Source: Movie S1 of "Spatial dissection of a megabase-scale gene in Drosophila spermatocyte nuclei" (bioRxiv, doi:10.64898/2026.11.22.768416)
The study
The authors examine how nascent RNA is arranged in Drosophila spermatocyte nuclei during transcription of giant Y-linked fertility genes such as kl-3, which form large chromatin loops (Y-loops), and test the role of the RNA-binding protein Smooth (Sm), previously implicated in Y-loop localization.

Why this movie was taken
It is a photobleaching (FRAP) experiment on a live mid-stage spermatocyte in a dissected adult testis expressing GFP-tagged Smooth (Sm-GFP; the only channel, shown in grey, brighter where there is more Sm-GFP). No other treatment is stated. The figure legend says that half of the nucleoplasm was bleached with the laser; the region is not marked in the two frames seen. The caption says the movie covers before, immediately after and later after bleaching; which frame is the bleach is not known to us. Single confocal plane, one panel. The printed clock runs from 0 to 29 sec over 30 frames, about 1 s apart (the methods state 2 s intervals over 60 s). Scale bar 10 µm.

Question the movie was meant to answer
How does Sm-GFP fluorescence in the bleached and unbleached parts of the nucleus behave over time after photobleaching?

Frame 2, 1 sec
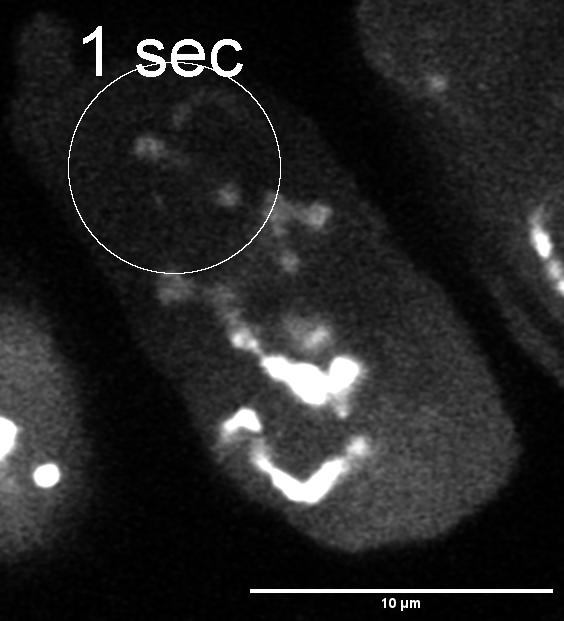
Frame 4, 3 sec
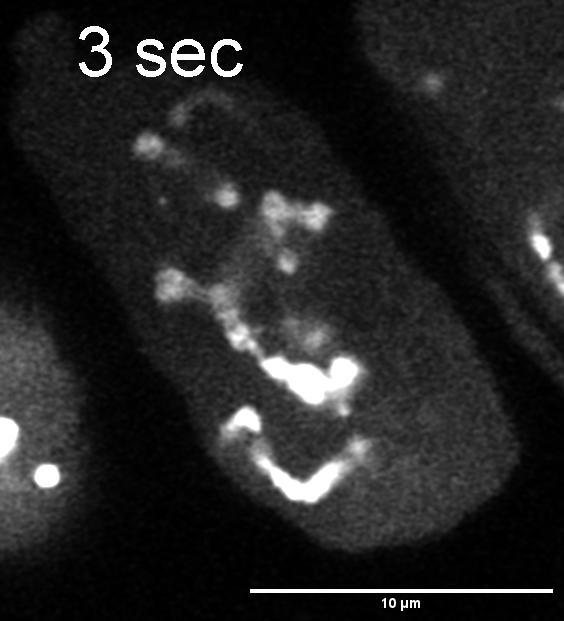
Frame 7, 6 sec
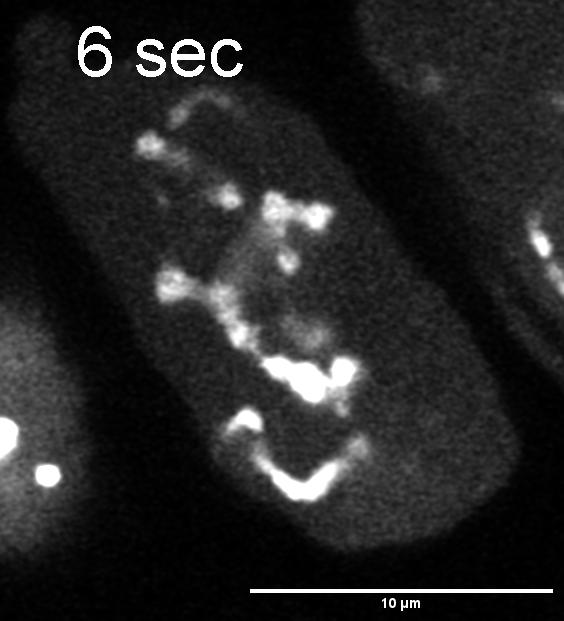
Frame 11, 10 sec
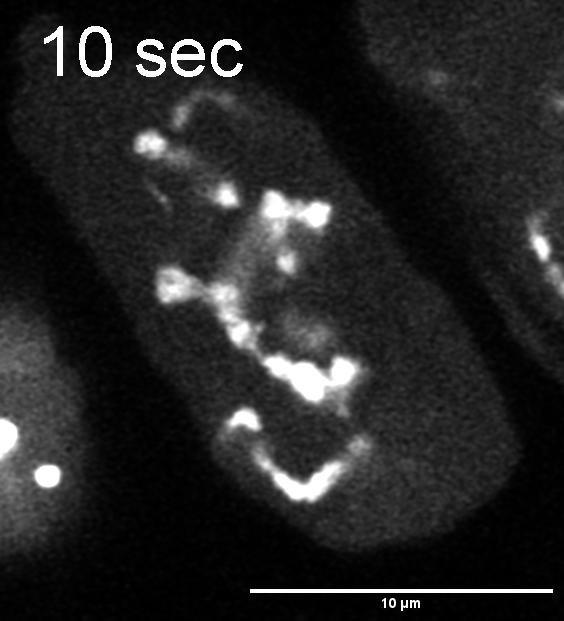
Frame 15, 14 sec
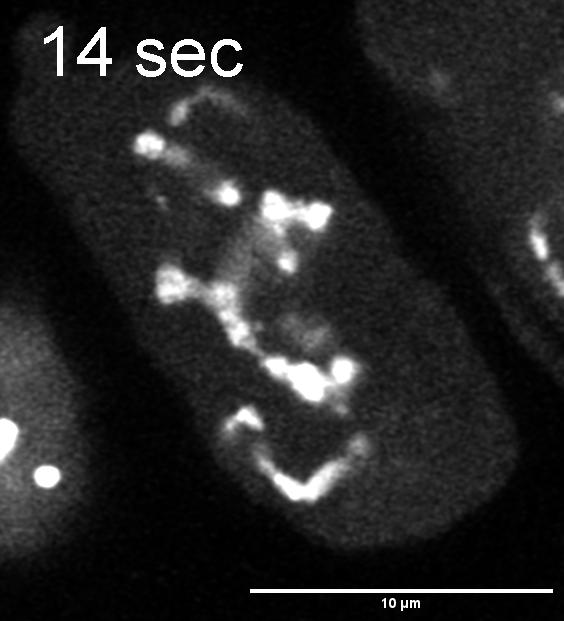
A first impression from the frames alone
Smooth on Y-loop-like strands swaps within seconds while the strands keep their shape and place. Seen: bleached clumps regain signal at their original sites, mostly by about 10 sec on the clock, and stay far brighter than the even nucleoplasm. No strand moves, merges or regrows. Inference: the strand is a lasting scaffold, probably nascent RNA, holding a steady amount of Smooth without keeping individual molecules. If Smooth helps to arrange the loops, it would do so as a rapidly renewed coat, not a fixed glue. Saturation before the bleach hides the exchanging fraction, so a stable bound subset remains possible.

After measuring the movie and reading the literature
Loop protein swaps quickly while loops keep shape
In one fly sperm-precursor nucleus, all eight bleached pieces of the strands marked by the protein Smooth regained signal in place within seconds while four unbleached pieces dimmed, so the strands last while most of their Smooth is swapped.

Untested first: this is one nucleus in one movie, with no RNA label, binding mutant or fixed control. It can show whether Smooth exchanges and the strands persist, not what holds it there.

The observation holds. All 8 bleached pieces measured regain signal in place, reaching half their rise in 3-5 frames, while all 4 unbleached pieces dim. Five of 8 pieces are more than 75% recovered by frame 10; the far polar arc is only 54% recovered, so the reader's 'mostly by 10 sec' is too broad. The pattern correlates 0.96 with its final form by frame 3 and 0.99 at the end, with clump shifts of at most about 1.6 pixels. An unbleached neighbour stays steady, and an accidentally bleached one does not recover, arguing against rescaling and reversible dark states.

The reader worried that saturation hides the exchanging fraction. Strand edges are unsaturated. With nucleoplasm subtracted, bleached edges rise from 9% to 35% of their starting signal and unbleached ones fall from 86% to 44%. They have not met by the last frames; taken as equilibrium, that gap means 11% immobile (7-17%). Extrapolated plateaus come closer: 0.34-0.37 and 0.35-0.41, or 0.35-0.36 for unbleached edges under strict exclusion of saturated surroundings. Most edge Smooth therefore exchanges; saturated cores remain unknown.

Some measurements do not fit one simple pool. Strands settle at about 0.35 of starting signal against 0.30 for nucleoplasm, and unbleached strands fall more slowly than the nucleoplasm beside them. An unknown display black level could explain the first; a slow minority or out-of-focus light might contribute. Recovery is slower farther from the unbleached half (Spearman -0.87, 8 pieces), which fits supply through nucleoplasm but also movement along strands. Exchange takes seconds, but the movie clock and the Methods differ twofold.

The scaffold is not shown. Nascent RNA is plausible from overlap in fixed nuclei. Equally, the authors' inference that Smooth acts 'rather than directly binding' transcripts goes beyond the data: fast recovery excludes stable, not brief, binding.

The main result is the paper's own: Fig. 4 shows this nucleus, plots equilibration and lists ten experiments at 10-13 s. Its colour legend in panel B appears swapped. The nearest precedent is CELF1 on frog lampbrush loops, exchanging over minutes while loops persist (PMC6096578). What remains is a stable-fraction estimate and a caution about the inference, so interest is low.

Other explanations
(1) The authors' reading: mobile in a phase-separated compartment, not directly binding nascent RNA. For: the same mobility. Against: fast turnover excludes stable, not brief, binding. Undistinguished; about 0.35. (2) Movement along the strand from its unbleached part. For: half-rise is slower farther from the unbleached half (Spearman -0.87, p=0.005, 8 pieces) and tau goes from 3.0 near to 10.7 far. Against: the nucleoplasm carries a similar gradient, and pieces separated in this plane all refill; links outside the plane are possible. About 0.2 as main route. (3) Reversible GFP dark state. For: no fixed control. Against: unbleached strands lose signal while bleached ones gain, and an accidentally bleached upper-right nucleus does not recover (63 to 26 to 23). Under 0.03 as main cause. (4) Drift, focus, display rescaling: about 1 px drift, steady neighbour. Under 0.02. (5) A stable or slow minority: 7-17% if frames 28-30 are taken as equilibrium, about 0-10% from plateaus (inference); saturated cores could hold more. (6) Imaging bleaching as the cause of the unbleached fall: the unbleached neighbour's dot loses about 6% (180 to 170, frames 2-30) against 45-58% in the four strand pieces; minor.

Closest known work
PMC6096578 (opened) is nearest: CELF1 on Xenopus lampbrush loops exchanges with nucleoplasm (80-100% FRAP recovery, half-time 1.5-2 min, three loci; 50% exit in 2.5-6 min) while many loops persist; called a dynamic phase-separated compartment. Same: RNA-binding protein turning over on a lasting giant transcription loop. Differs: species, protein, whole-locus bleach, verified nascent RNP label, fixed control; Smooth half-rises in 3-5 frames, so over ten times faster even at 2 s per frame. What is left as new here is only a stable-fraction estimate for Smooth at strand edges. PMC6508621 (passages opened): Blanks and Heph on Y-loops, no FRAP in the passages seen. PMC10016678 (passages): nascent RNA along Y-loops, no FRAP in passages seen. PMC13370334 and PMC2386818 (keyword searched, no match for FRAP or Smooth).

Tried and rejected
Rejected as main causes: display rescaling, drift, imaging bleaching, dark states. Went against my reading: halves still unequal at frames 28-30; strand plateaus above nucleoplasm, and unbleached strands slower than nearby nucleoplasm; distance gradient compatible with along-strand movement; the looser bright-pixel selection left plateaus apart (0.36-0.37 vs 0.40-0.41), the stricter one did not. The exchange model driven by local nucleoplasm fitted better than a free exponential in only 3 of 14 pieces and equally in 1, so no exit rate is claimed. First nucleoplasm boxes touched the drawn circle and were replaced. Correction: 8 literature searches were run, not ten; none returned another FRAP study of Smooth. Fig. 4 and the FRAP text were opened in the same batch as the first pixel check, so the measurements were not blind to them.

